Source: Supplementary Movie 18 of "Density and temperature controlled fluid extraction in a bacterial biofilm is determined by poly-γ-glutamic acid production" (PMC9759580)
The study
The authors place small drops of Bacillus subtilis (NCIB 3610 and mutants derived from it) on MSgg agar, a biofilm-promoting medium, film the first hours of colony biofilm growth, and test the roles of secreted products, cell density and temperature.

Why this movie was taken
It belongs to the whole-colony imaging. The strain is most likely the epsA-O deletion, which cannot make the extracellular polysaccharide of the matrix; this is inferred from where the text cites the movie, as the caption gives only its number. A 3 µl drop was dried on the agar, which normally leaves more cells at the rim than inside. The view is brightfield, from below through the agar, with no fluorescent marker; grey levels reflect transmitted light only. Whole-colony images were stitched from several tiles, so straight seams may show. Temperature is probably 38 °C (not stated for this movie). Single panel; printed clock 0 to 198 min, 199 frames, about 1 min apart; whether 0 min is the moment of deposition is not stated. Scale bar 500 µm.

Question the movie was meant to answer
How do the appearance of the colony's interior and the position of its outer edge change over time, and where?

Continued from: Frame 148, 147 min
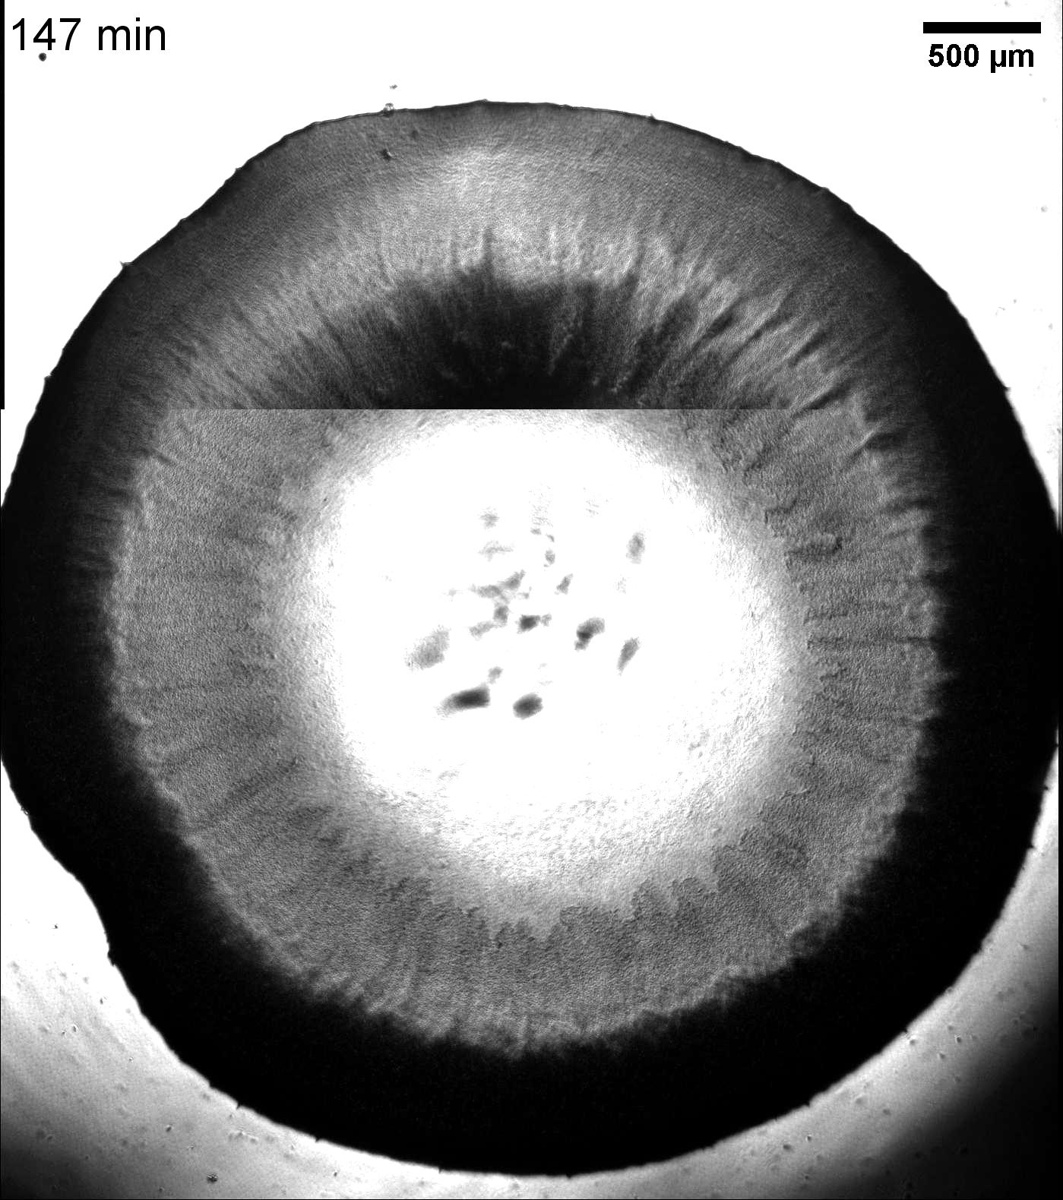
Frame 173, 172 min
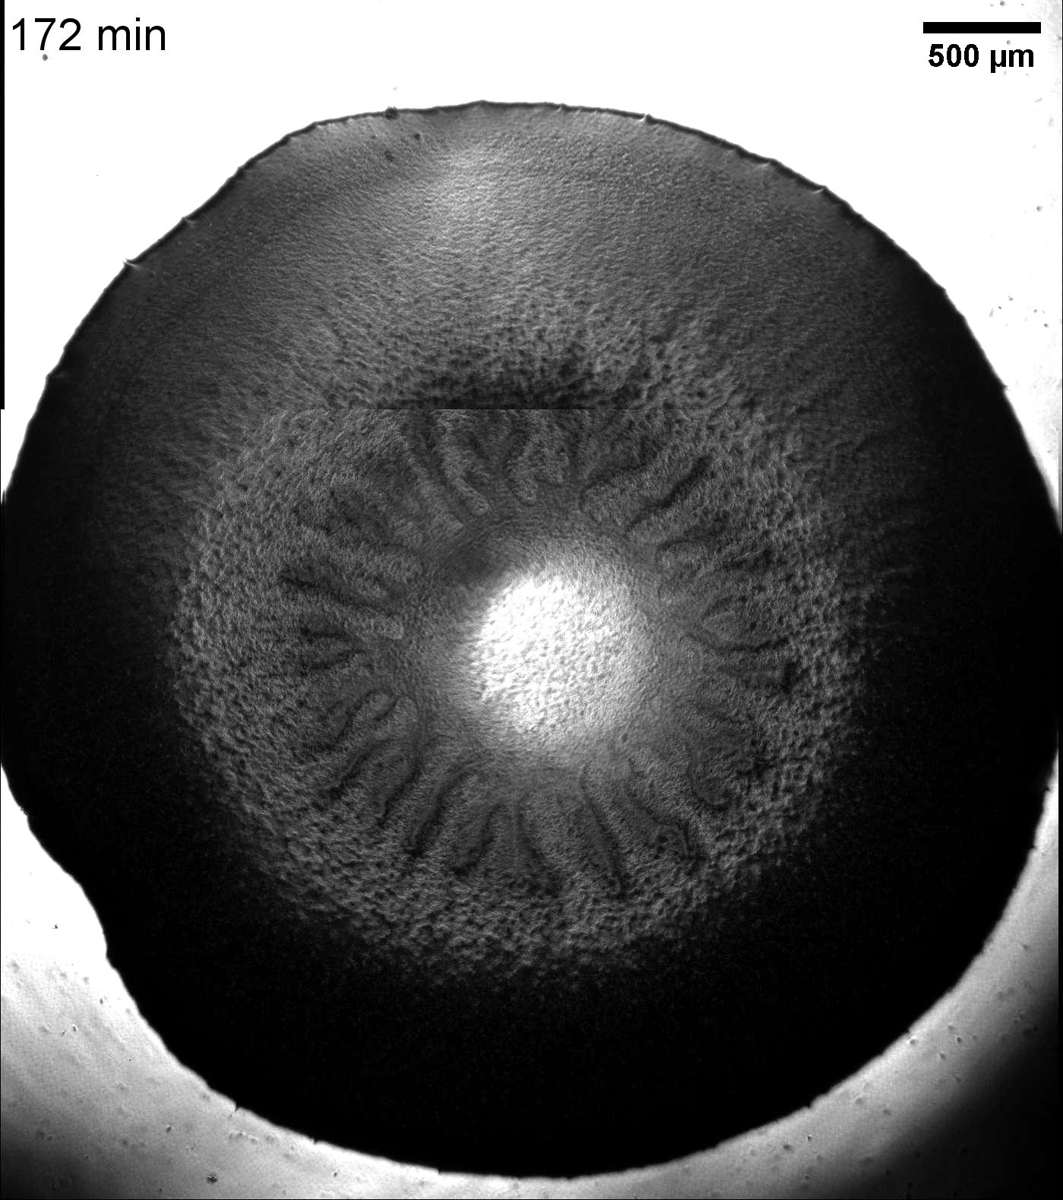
The colony is completing its conversion into one continuous, probably domed wet layer, while its footprint stays almost fixed. The pale centre shrinks from about 2 mm to 0.75 mm across, its margin moving in at roughly 25 µm/min, and the dark outer slope extends inward by about 300 µm. The outer edge moves no more than about 10 µm and keeps its indentation. Fluid is therefore probably adding height over a pinned contact line, with cell growth also darkening the layer.

The last central patches draw together, form one blurred patch by 160 min and are gone by 168 min. Grainy texture then covers the centre, supporting the earlier view that cells remained there, perhaps resuspended.

Behind the closing margin, the scallops lengthen into wavy radial fingers; from about 164 min, coarse granules replace the outer streaks and reshuffle almost completely every minute. Collective swimming in a dense suspension fits such restless texture, and surface-tension flow could carry the slower fingers; single cells are unresolved. If EPS is absent, closure does not need it. The halted edge is not evidence for an EPS defect either, since outward expansion also ceases at this stage in the companion colony (Supplementary Movie 17, strain not stated, perhaps wild type).

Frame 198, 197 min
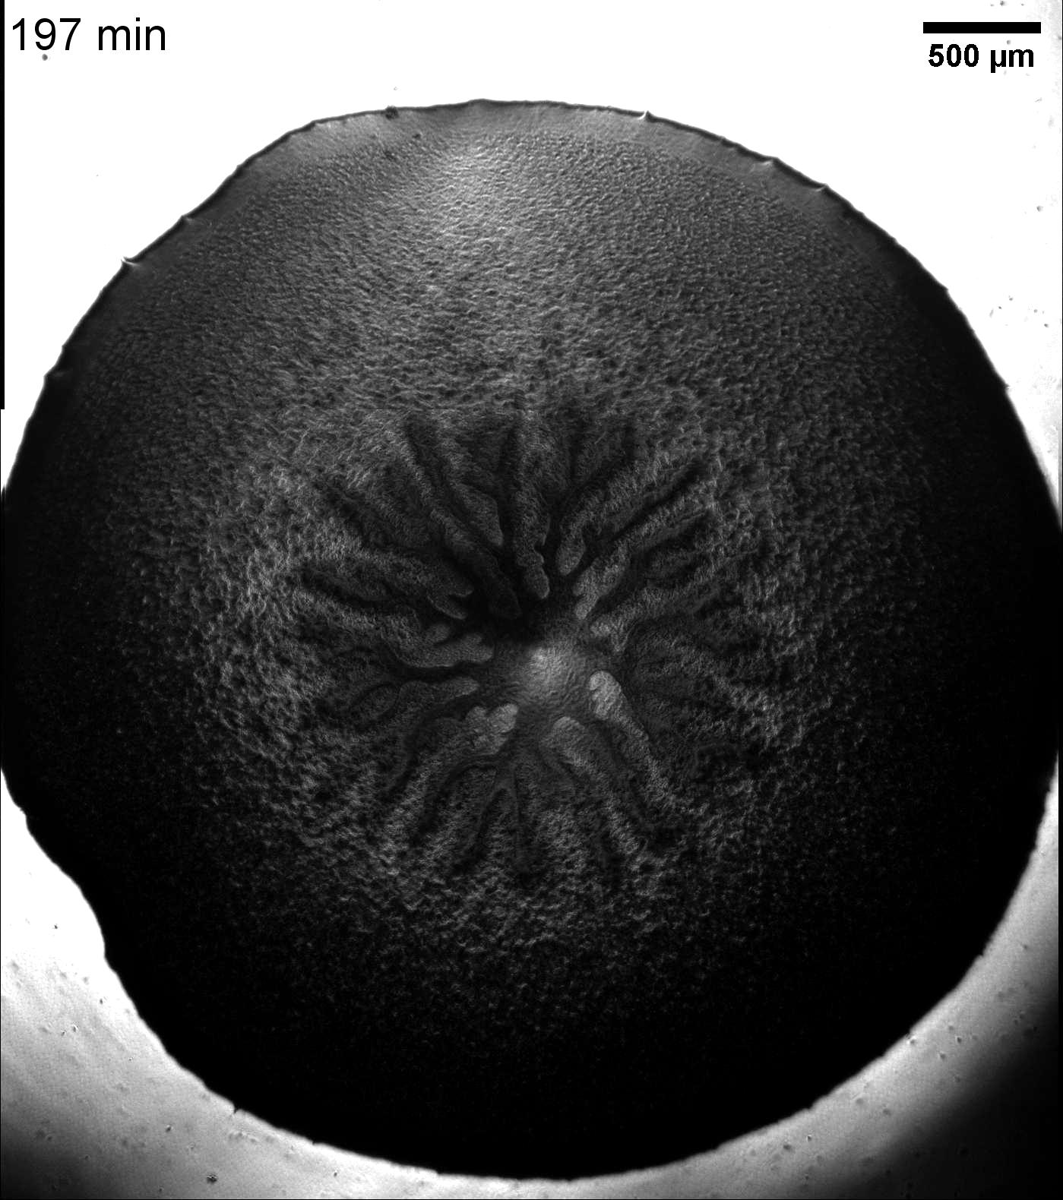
The colony is reorganising inside an almost fixed footprint, as fingers within the wet layer converge on its centre. The short wavy fingers lengthen into rounded, grainy lobes separated by dark branching channels. Their tips move inward by roughly 400 µm (about 15 µm/min) while their outer ends stay nearly in place, too far for growth alone; the upper channels end along a tile seam, so their outer ends there are less certain. The pattern continues the fingering instability that the authors name in a companion colony. Surface-tension flow is one likely driver, perhaps using surfactin; a dense cell suspension fingering through thinner fluid, or collective swimming, could also fit, and single cells remain unresolved.

The pale centre shrinks to a dim spot 0.2–0.3 mm wide, closing more slowly than before, at about 10 µm/min. It may now mark the near-flat top of a dome rather than a gap left to fill. Coarse granules, which reshuffle within a minute, spread outward toward the rim and become visible within the inner part of the dark slope, perhaps because the surface flattens there as motion and mixing extend.

The outer edge again moves no more than about 10 µm, keeping its indentation and remaining teeth. If EPS is absent, internal motion continues without it. The still edge need not reflect missing EPS, because a fluid dome held by its own surface tension would also stay put.

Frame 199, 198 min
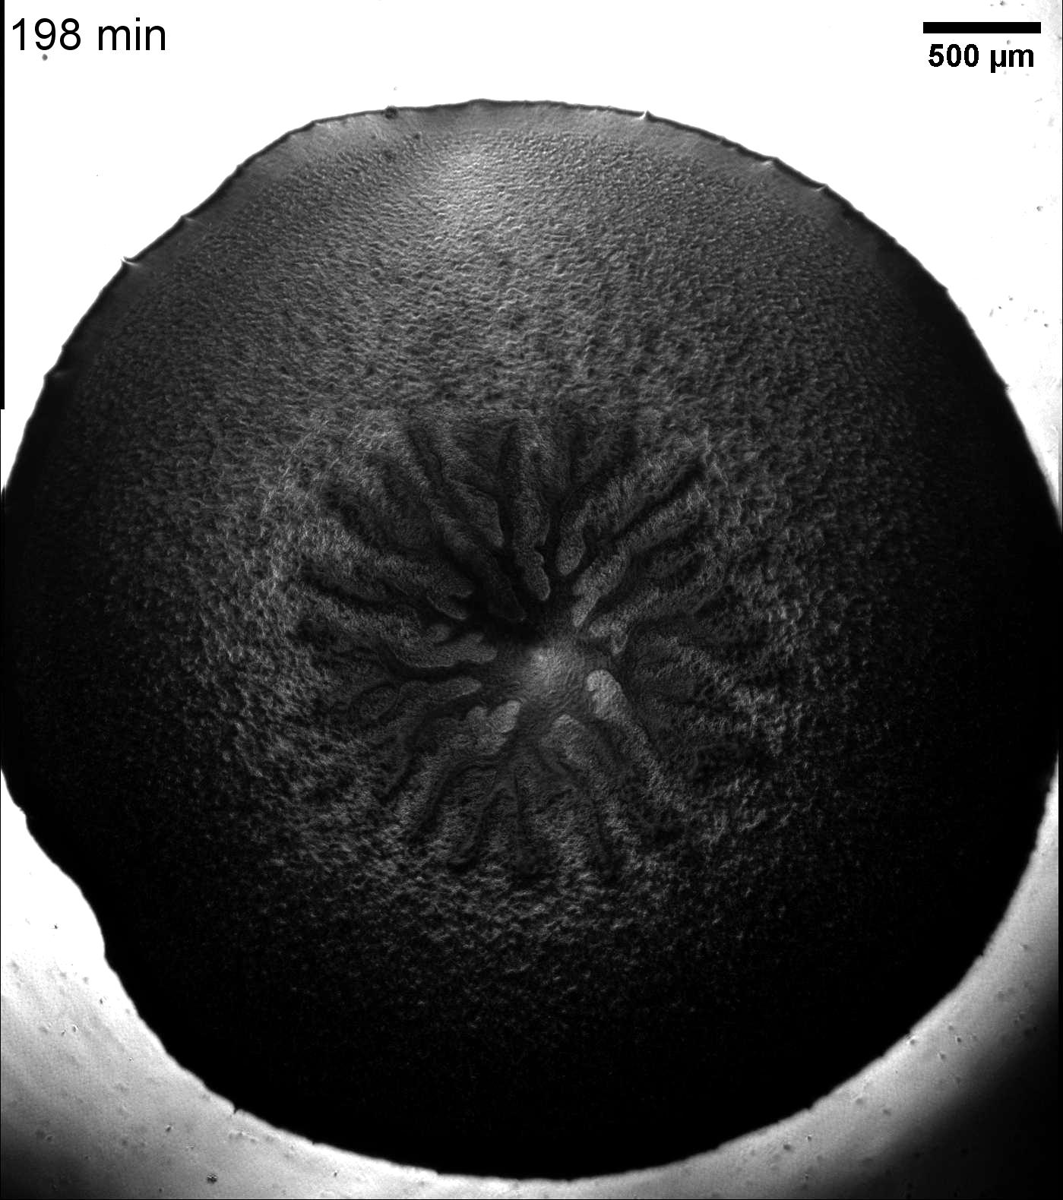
The colony keeps churning inside its fixed footprint, with no new transition in this final minute. Most lobe tips stay put or edge inward by no more than about 20 µm, compatible with the earlier slow convergence, and the outer edge does not visibly move.

The coarse granules around the lobes, however, form a largely different pattern from the one a minute earlier, while the lobes and channels keep their shapes. Growth cannot rearrange that texture so fast, so cells, or the fluid surface above them, are in constant motion. Collective swimming of a dense suspension is the likeliest reading: in the companion colony (Supplementary Movie 17) the authors report motility everywhere once fluid covers the colony. Flow driven by surface-tension differences could carry the slower lobes; single cells remain unresolved here.

If EPS is absent, the colony can still form a mobile wet layer. Deleting *epsA-O* would also remove EpsE, the flagellar clutch that stops swimming in *B. subtilis* biofilms (PMC3000366), so these cells might be slow to settle again. This movie alone cannot show that, nor that losing EPS caused the stalled edge.

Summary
A drop of *Bacillus subtilis*, probably unable to make EPS, turned from scattered, stationary cell patches into a continuous wet layer in constant motion. Growth adds cells, but the later changes were too fast for growth alone; water uptake, surface tension and swimming are likely contributors that brightfield cannot fully separate. Interior patches held for about 10 min, shrank to dots by 25–28 min and re-formed by 50 min, many in the same places, while the rim thickened. From about 50 to 115 min the edge crept outward at 1.5–2.5 µm/min, toothed at first, as a granular mesh filled the interior and coarsened into bumps. From about 108–115 min fine grain in the rim began to rearrange every minute; the edge smoothed and slowed, and a grey layer swept inward at up to 30–40 µm/min, reaching most of the centre by 172 min. Patches vanished just ahead of it, probably submerged or remixed. Radial ticks appeared from about 120 min, became streaks, then fingers, then lobes converging on the centre by 198 min. The footprint meanwhile barely changed. A companion colony (Supplementary Movie 17), annotated by the authors, runs through the same order more slowly: interior filling, fluid entering the coffee ring, fluid moving inward, expansion ceasing, fingering, and motility everywhere.

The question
The interior changed in stages: open scatter (0 min), patches re-forming (50 min), bumps clearing behind a moving, thickened rim (125 min), then a nearly complete grey layer with radial fingers (172 min) and converging lobes (198 min). The conversion ran from rim to centre, as expected if the denser coffee ring draws in fluid first. The outer edge advanced only about 150–200 µm in total, mostly between 50 and 117 min, then almost stopped; its indentation persisted, reduced from about 100 to 60 µm deep. The movie answers the question clearly for the timing and place of these changes, although the side edges leave the field late. It answers only partly what the interior changes are, because overexposure, seams and unmeasured height limit interpretation. Without a matched wild type, it cannot show what EPS contributes; it does show that, if EPS is absent, wetting, motion and fingering go ahead without it.

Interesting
First, the edge nearly stalled just as the interior converted fastest. The companion colony's edge stops at the same stage, so missing EPS is probably not the reason if that colony is wild type, as seems likely but is not stated. Surface tension holding a dome of fluid is a better guess, as reported for other *B. subtilis* colonies (PMC4616241). Height profiling of wild-type, *eps* and surfactin mutants under the same conditions would test it.

Second, motion started at the rim before the wet front visibly swept inward, and radial lobes later converged while surrounding granules rearranged within a minute. Collective swimming, surface-tension flow or both could drive this; I am confident of rapid motion, not of how much each contributes. Tracer beads, fast high-magnification imaging, and flagellin (*hag*) and surfactin (*srfAA*) deletions would help. In Movie 17 motility later arrests and expansion resumes; this movie ends without showing such an arrest. Because EpsE, a flagellar clutch, is encoded in the same operon (PMC3000366), a longer recording of the mutant would be telling.

Third, patches shrank and returned within 50 min, some clusters in place. The cells stayed while the film over them probably changed thickness, perhaps through water exchange with the agar. A similar dot stage in Movie 17 argues against focus drift alone, but confidence is moderate. Constitutive GFP imaging with controlled humidity would distinguish cells from film.

